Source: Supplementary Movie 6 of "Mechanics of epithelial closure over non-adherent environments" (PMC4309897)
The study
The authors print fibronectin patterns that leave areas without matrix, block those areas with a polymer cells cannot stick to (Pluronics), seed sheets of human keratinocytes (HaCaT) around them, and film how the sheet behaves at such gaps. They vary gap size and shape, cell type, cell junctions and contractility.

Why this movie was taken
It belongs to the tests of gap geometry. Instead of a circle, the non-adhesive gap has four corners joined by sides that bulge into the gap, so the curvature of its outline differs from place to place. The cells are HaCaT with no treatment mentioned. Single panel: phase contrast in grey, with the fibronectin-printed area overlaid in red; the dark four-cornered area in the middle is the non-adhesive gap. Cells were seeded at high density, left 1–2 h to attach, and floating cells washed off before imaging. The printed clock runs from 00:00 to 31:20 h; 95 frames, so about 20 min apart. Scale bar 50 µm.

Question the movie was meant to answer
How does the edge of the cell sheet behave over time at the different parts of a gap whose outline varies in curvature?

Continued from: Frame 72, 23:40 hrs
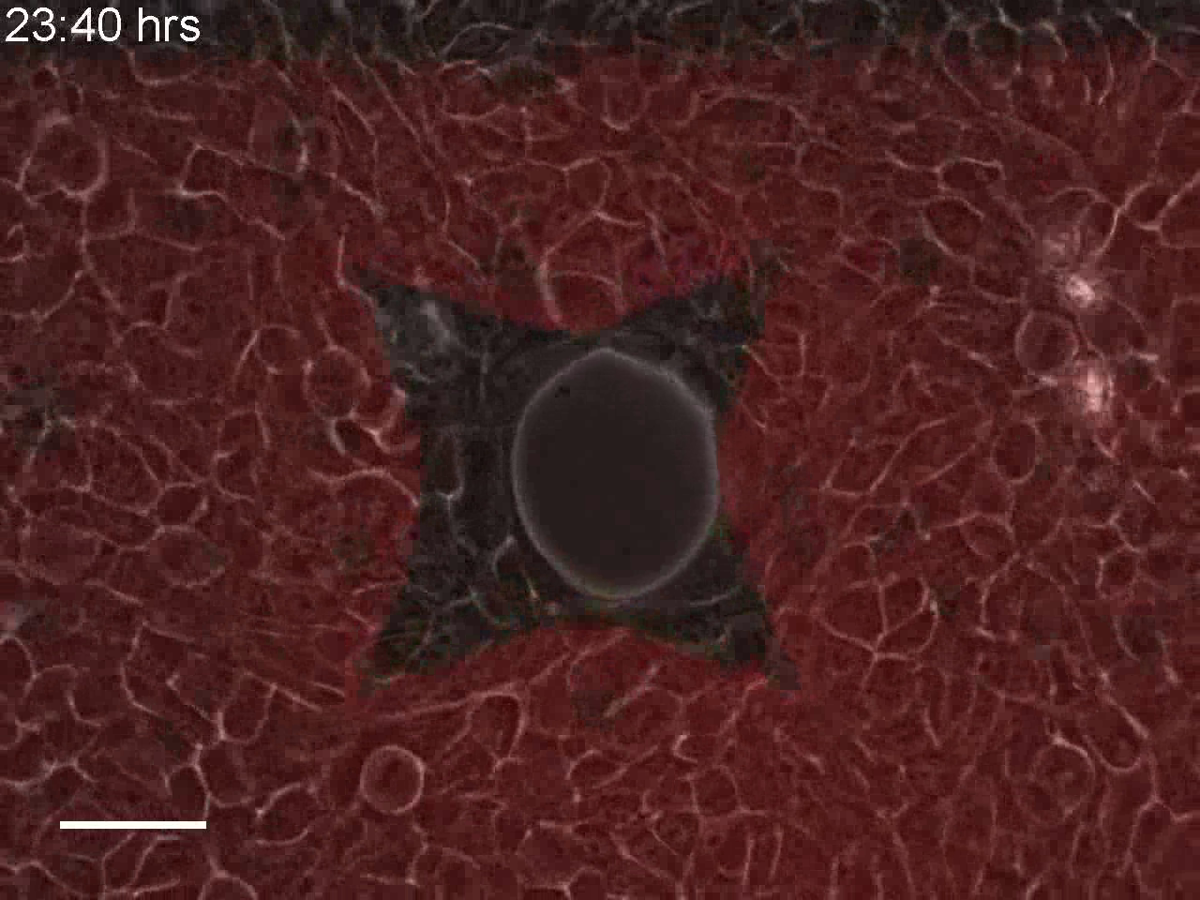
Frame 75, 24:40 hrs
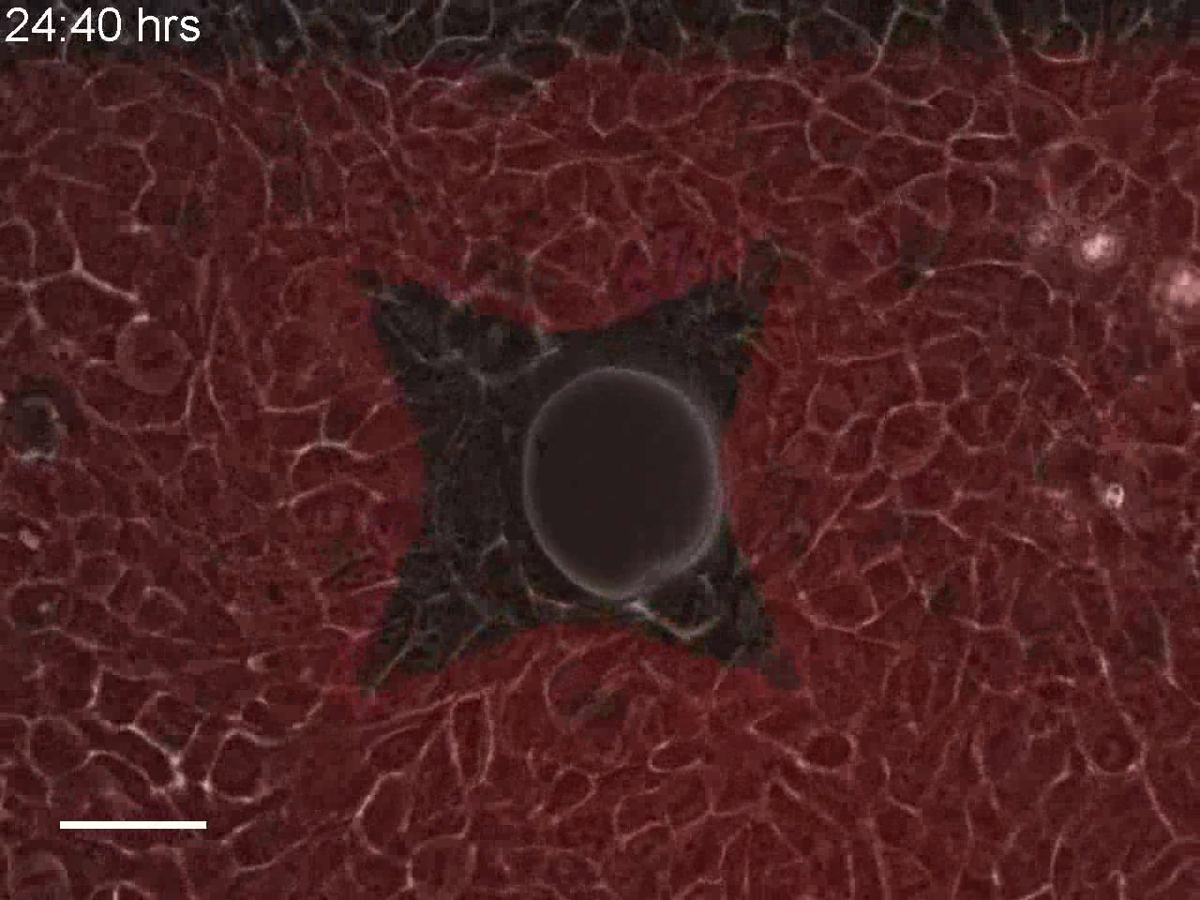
The suspended rim resumes slow net closure and rounds itself out, cutting the gap's area by roughly a tenth. After holding until 24:00, the upper arch advances about 7 µm, nearly recovering the last hour's slip, and its blunt peak flattens into a smooth arc. The left edge gains about 4 µm while the right stays near its print. This fits line tension from a probable actin cable smoothing sharp bends, although tissue supplied from above could help. The lower margin slips slightly, then recovers, so the opposite edges are no longer moving together as strongly as before. At the lower right the rim flattens locally as a bright curved cell border appears just behind it, probably a suspended cell reshaping.

Right of the gap, a round cell becomes two adjacent profiles by 24:00, a good division candidate. A refractile body beside it travels over 40 µm past its neighbours, indicating loose attachment above the sheet. The round cell below the lower-left corner fades without a clear division.

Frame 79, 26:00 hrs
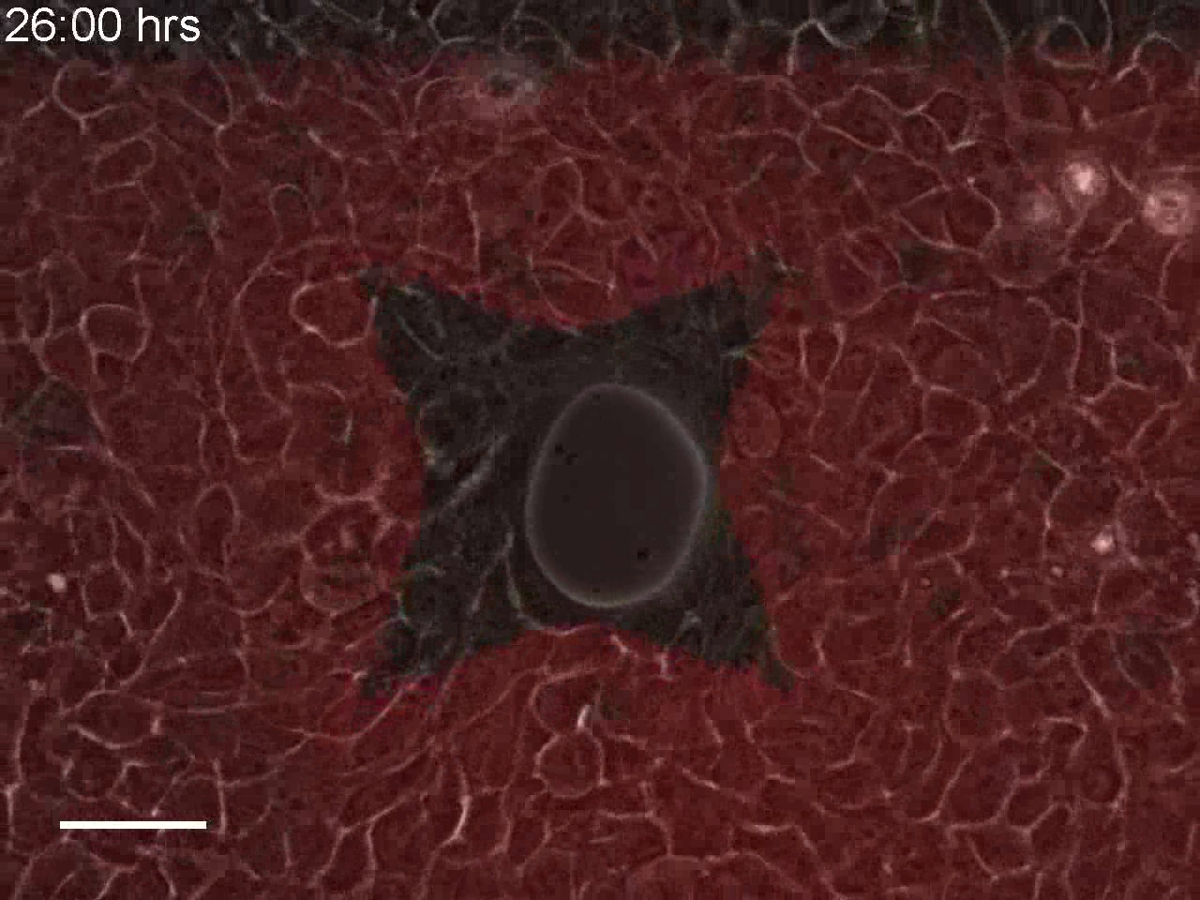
The suspended rim closes slowly until 25:20, then gives a little back, leaving the gap's area roughly a tenth smaller; it works mainly from above and from the right. The upper arch advances by about 5 µm. The right margin, long held near its print, moves inward by a similar amount, mostly between 24:40 and 25:40, so a thin strip of suspended tissue again separates it from fibronectin. Its outline there is concave, so line tension from a probable actin cable would pull it inward. The left margin holds below but advances at its upper part, while the lower margin slips about 3 µm toward its print, mostly after 25:40, so the gap becomes egg-shaped. Cells left of, right of and below the gap drift toward the bottom by about 12-17 µm, so flow of the anchored sheet may help the arch forward and draw the lower margin back.

At the lower right, the bright border behind the rim fades and the local flattening smooths out, as expected if tension redistributes along a connected edge. Suspended cells at the left now show oblique, elongated borders, perhaps from stretching.

Beside the right flank, a smooth round cell appears by 25:40, possibly entering mitosis; no division is seen.

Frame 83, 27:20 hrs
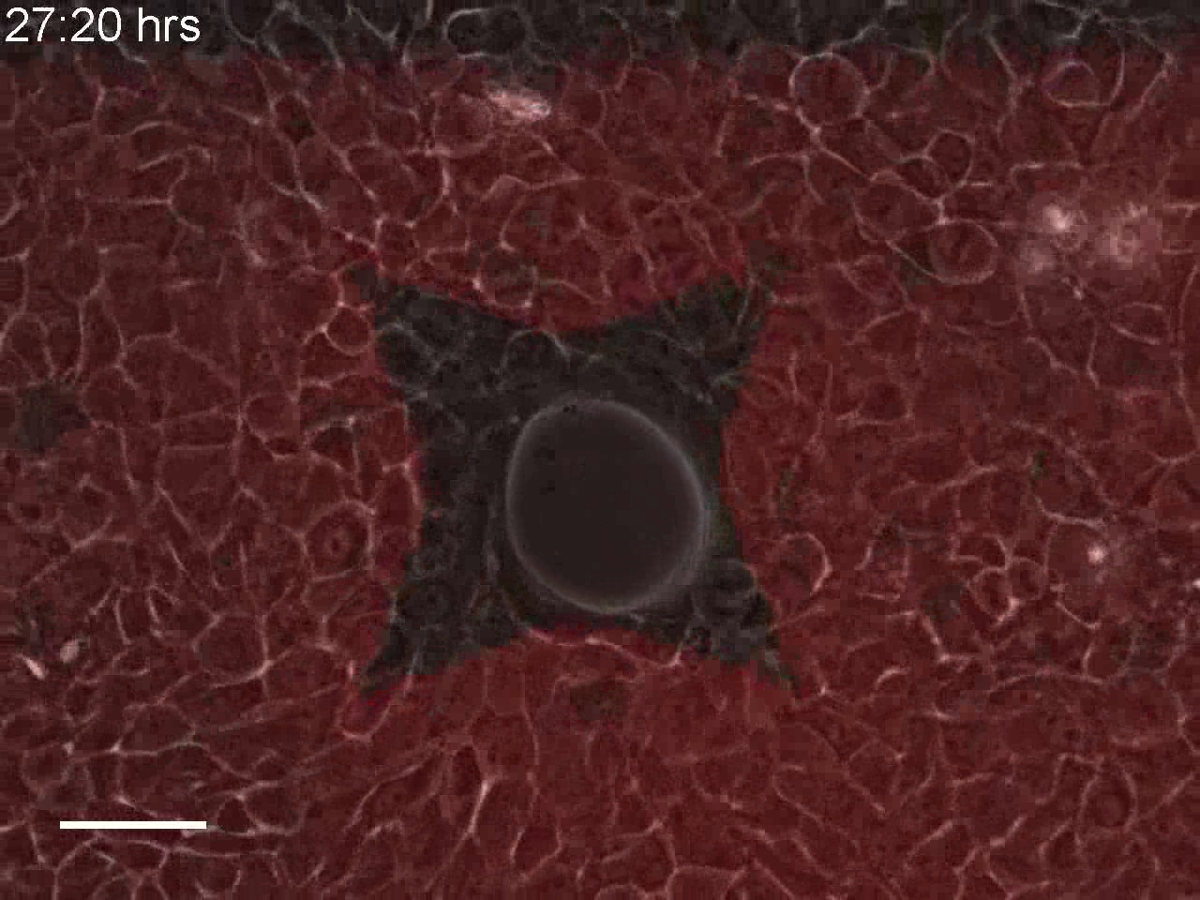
The suspended rim rounds itself out rather than closing: the upright egg becomes nearly circular, while its area swells by about a tenth until 27:00 and ends a few percent larger. The upper arch advances about 6 µm, mostly by 26:20, but the left margin falls back about 8 µm and the upper-left edge about 10 µm until 27:00, and both then begin to recover. The lower edge slips slightly and the right barely moves. Line tension from a probable actin cable would favour this even curvature, and a connected rim could yield at the left as it moves in from above. The anchored cells left of the gap are not seen to drift away from it, so the yielding more probably arises within the suspended tissue.

There, a cell near the upper-left corner rounds up over Pluronics by 27:00, with a band across it, and is replaced by two profiles at 27:20: probably a division without underlying matrix, and perhaps a cause of the local slackening. Behind the left margin, the long oblique borders give way to shorter, more rounded outlines, suggesting less stretched cells.

The round cell beside the right flank blends in by 26:20 without visible division. Farther right, a smooth round cell at 27:00 is replaced by two similar, adjoining profiles at 27:20, a strong division candidate.

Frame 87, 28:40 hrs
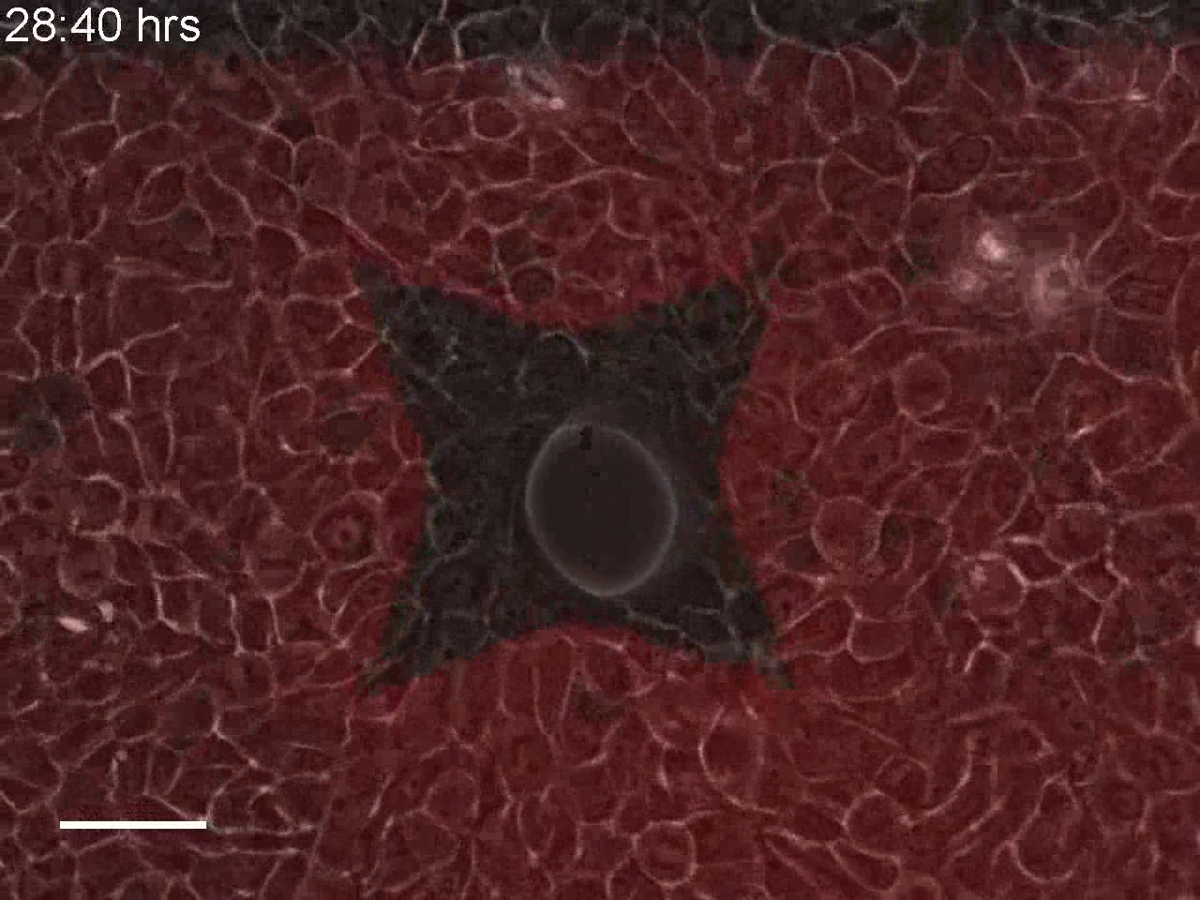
The suspended sheet now closes from all sides, losing about two-fifths of the gap's area: its fastest sustained gain in recent hours, mostly between 27:40 and 28:20. The right margin advances about 10 µm, the upper arch about 8 µm, and the left and lower margins about 6 µm each. Every mid-side stands clear of its fibronectin, including the lower one by more than 10 µm. Simultaneous inward movement fits contraction of a closed ring better than the earlier paired shifts did. With the whole rim concave, tension from a probable actin cable acts inward everywhere and bends more sharply as the hole shrinks, so closure could speed up.

Sheet flow contributes less now: above, below and to the right of the gap, cells show almost no drift along its long axis and its centre hardly moves. Bright bodies right of the gap do travel roughly 20 µm toward it during the fastest phase, but the cells beneath them do not follow, so these are probably loosely attached.

The paired round profiles there broaden and blend among neighbours, as respreading daughters would. A new round cell nearer the gap at 28:40 has a dark bar across its middle, as a metaphase plate would look, so it is probably in mitosis.

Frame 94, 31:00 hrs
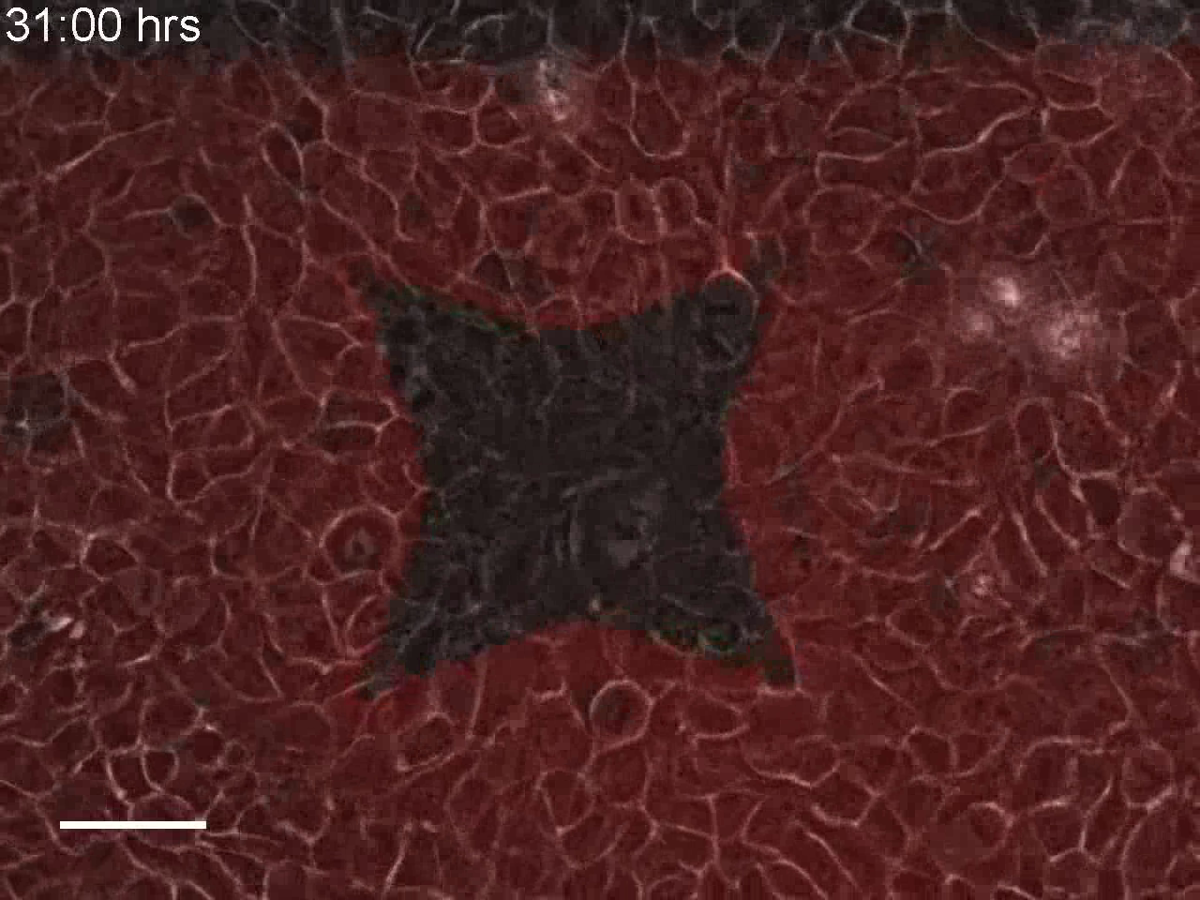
The suspended sheet finishes closing: the oval hole, about 50 by 60 µm at 28:40, shrinks to about 30-35 µm by 30:00 and about 26 µm by 30:20. Only a faint remnant is left at 30:40, and no rim is distinguishable by 31:00, though a tiny opening could escape detection. Area falls fairly steadily, so the radius shrinks faster as the hole gets smaller. This supports the expected effect of cable tension on an increasingly curved rim, although actin remains unseen and cell spreading could help at the end.

Tissue advances farther from above and the left, so the hole seals off-centre, toward the lower-right corner. Uneven tissue supply or pull from the surrounding sheet probably shifts that point. Cells within the suspended layer remain active: near the lower-left corner one rounds up over Pluronics at 30:00 and is two less distinct profiles by 30:20-30:40, probably a division, and at 31:00 another has rounded over the upper-right tip.

Above the gap, one round cell at 30:40 becomes adjoining profiles, a strong division candidate. Right of the gap, elongated cells converge in a fan from 30:00, suggesting local pulling or an extrusion site. The barred round cell near that flank is replaced by two smaller adjoining profiles by 29:20, consistent with division.

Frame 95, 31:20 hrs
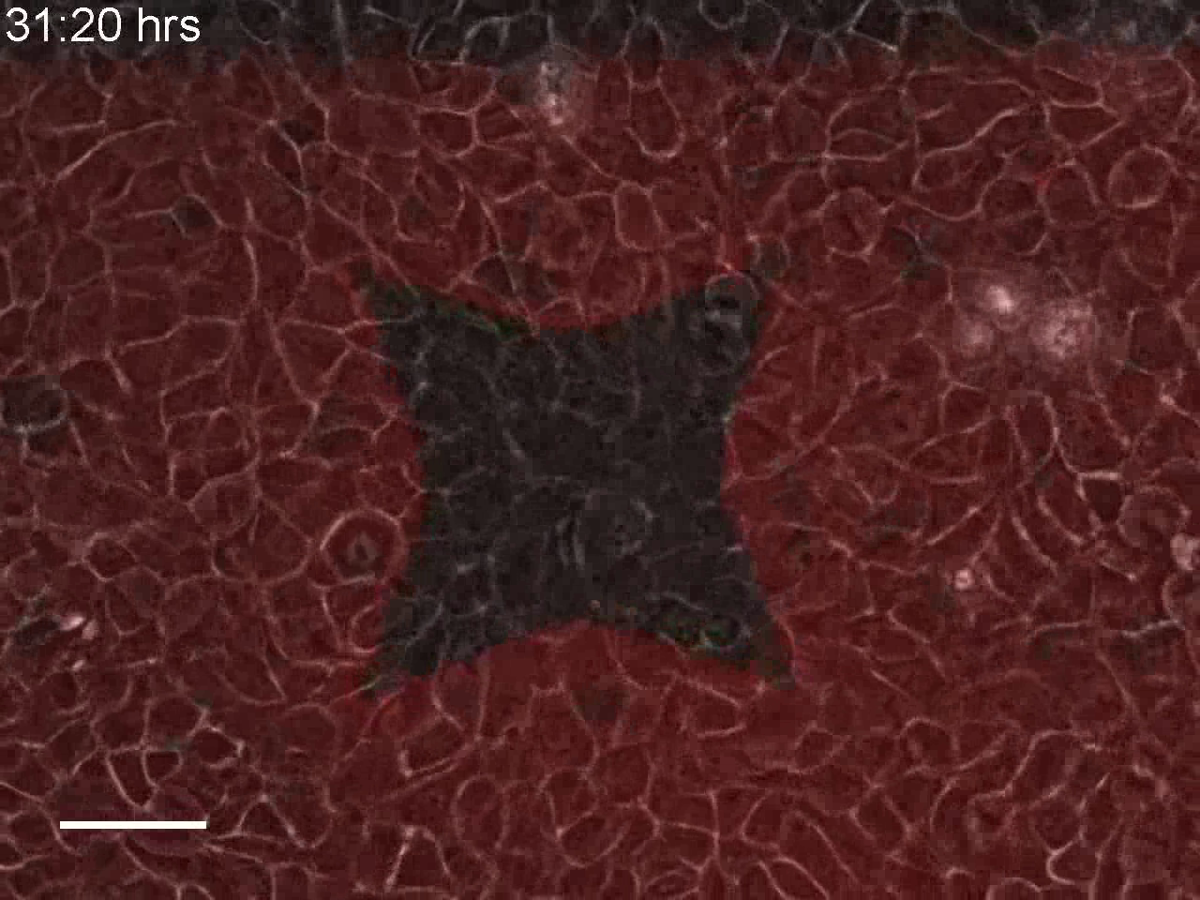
The suspended layer holds over the Pluronics after closure: no dark opening reappears. Where a faint pale patch lay 20 minutes ago, toward the lower-right corner, a broken ring of bright arcs about 20 µm across now encloses textured tissue, probably the borders of cells meeting at the last site to seal. Neighbours have probably joined through new cadherin contacts, turning an inward-pulling margin into ordinary tissue, but phase contrast cannot show junctions or exclude a tiny pore.

Over the whole movie, the edge advanced first at the concave corners while the inward-bulging sides stayed on fibronectin. Those sides generally lifted away once the shared rim had become concave, with setbacks when the surrounding sheet drifted. This fits curvature-dependent line tension opposed by anchorage and modified by sheet flow.

Suspended cells can still divide: the cell that had rounded over the upper-right tip, with a dark bar at 31:00, now shows two separated dark bands, as chromosomes parting in anaphase would look. Right of the gap, the fan of elongated cells persists, and a small refractile body beside it becomes compact and brighter, possibly a dying or extruding cell. Above the gap, one of the paired profiles still has a clear outline while its partner has faded, compatible with a daughter respreading. The round cell below the gap also loses its outline, without visible division.

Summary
HaCaT keratinocytes anchor to fibronectin through integrins and, once joined by cadherin junctions, can suspend tissue over ground they cannot grip. At 00:00 the sheet was discontinuous and much of the gap edge followed the print. Cells spread and packed, and smooth arcs spanned three corners by 01:40 and the fourth by 03:40. By 11:40 the upper and right-hand arcs had merged into a shared curve, while the lower side still bulged inward on its print.

Progress was halting. The gap enlarged by about a tenth by 15:40, became near-circular at 17:40, then lost its symmetry. Net closure resumed by 22:40, sped up after 27:20, and no opening was distinguishable by 31:00. At 31:20 suspended tissue covered the non-adhesive area, although a tiny pore cannot be excluded.

The likely mechanism is a contractile margin, probably a multicellular actin cable, pulling inward where the rim is concave, with anchorage opposing it and drift of the sheet helping or opposing. Actin and forces were not imaged here. In the study's companion movies of circular gaps, blebbistatin reopened a partly closed gap within about two hours and a cut edge recoiled within seconds, which supports contractile tension; a thymidine-treated sheet still closed, so added cells from division seem not to be essential.

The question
The movie answers this clearly for edge movement and only partly for mechanism. The concave corners advanced first (from about 01:20 to 07:40), whereas the inward-bulging sides stayed on fibronectin without measurable retreat, probably held by integrins. The upper side lifted off by 07:40 to 11:40, once neighbouring arcs had merged, and the other sides followed between about 17:40 and 28:40, with setbacks. The rim therefore tended to become round before closing. In epithelial gaps closing on matrix, edges bulging into the gap likewise halted until neighbouring concave regions caught up (PMC4510701). Curvature did not set the timing alone: the lower-left corner stalled for hours, and margins that were already concave sometimes retreated. This fits curvature-dependent tension, but one gap without actin or force imaging cannot prove it.

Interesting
The suspended rim repeatedly lost ground as the surrounding sheet drifted back and forth by tens of micrometres: up until about 16:40, down until 21:00, up until 24:00, then down again. The gap's centre moved up and down with that drift (correlation about 0.8), and the margins facing it gained while those behind it lost. Flow probably carries the rim, although such slow swings can correlate by chance. Velocity mapping with traction microscopy, or laser cuts in the surrounding sheet, would test it.

The lower-left corner advanced about 12 µm by 04:20, then stalled for more than eight hours, slipping toward its tip at times, before moving nearly 20 µm by 15:40. Its cable may have matured late, its neighbours may have supplied little tissue, or the sheet's upward drift may have released it. The delay is clear but its cause unknown. Live actin and myosin reporters across many identical gaps would show whether it recurs.

Cells in the suspended layer appear to divide without matrix beneath them: near the upper-left corner at 27:00, the lower-left at 30:00 and the upper-right at 31:20. The rim nearest the first fell back as that cell rounded, and it also slipped when a cell beside the lower-left corner rounded at 08:20. Rounding may locally slacken or pull on the margin; I am fairly confident of the divisions and unsure of the link. A chromatin reporter with many gaps, and timed mitotic block, would test it.

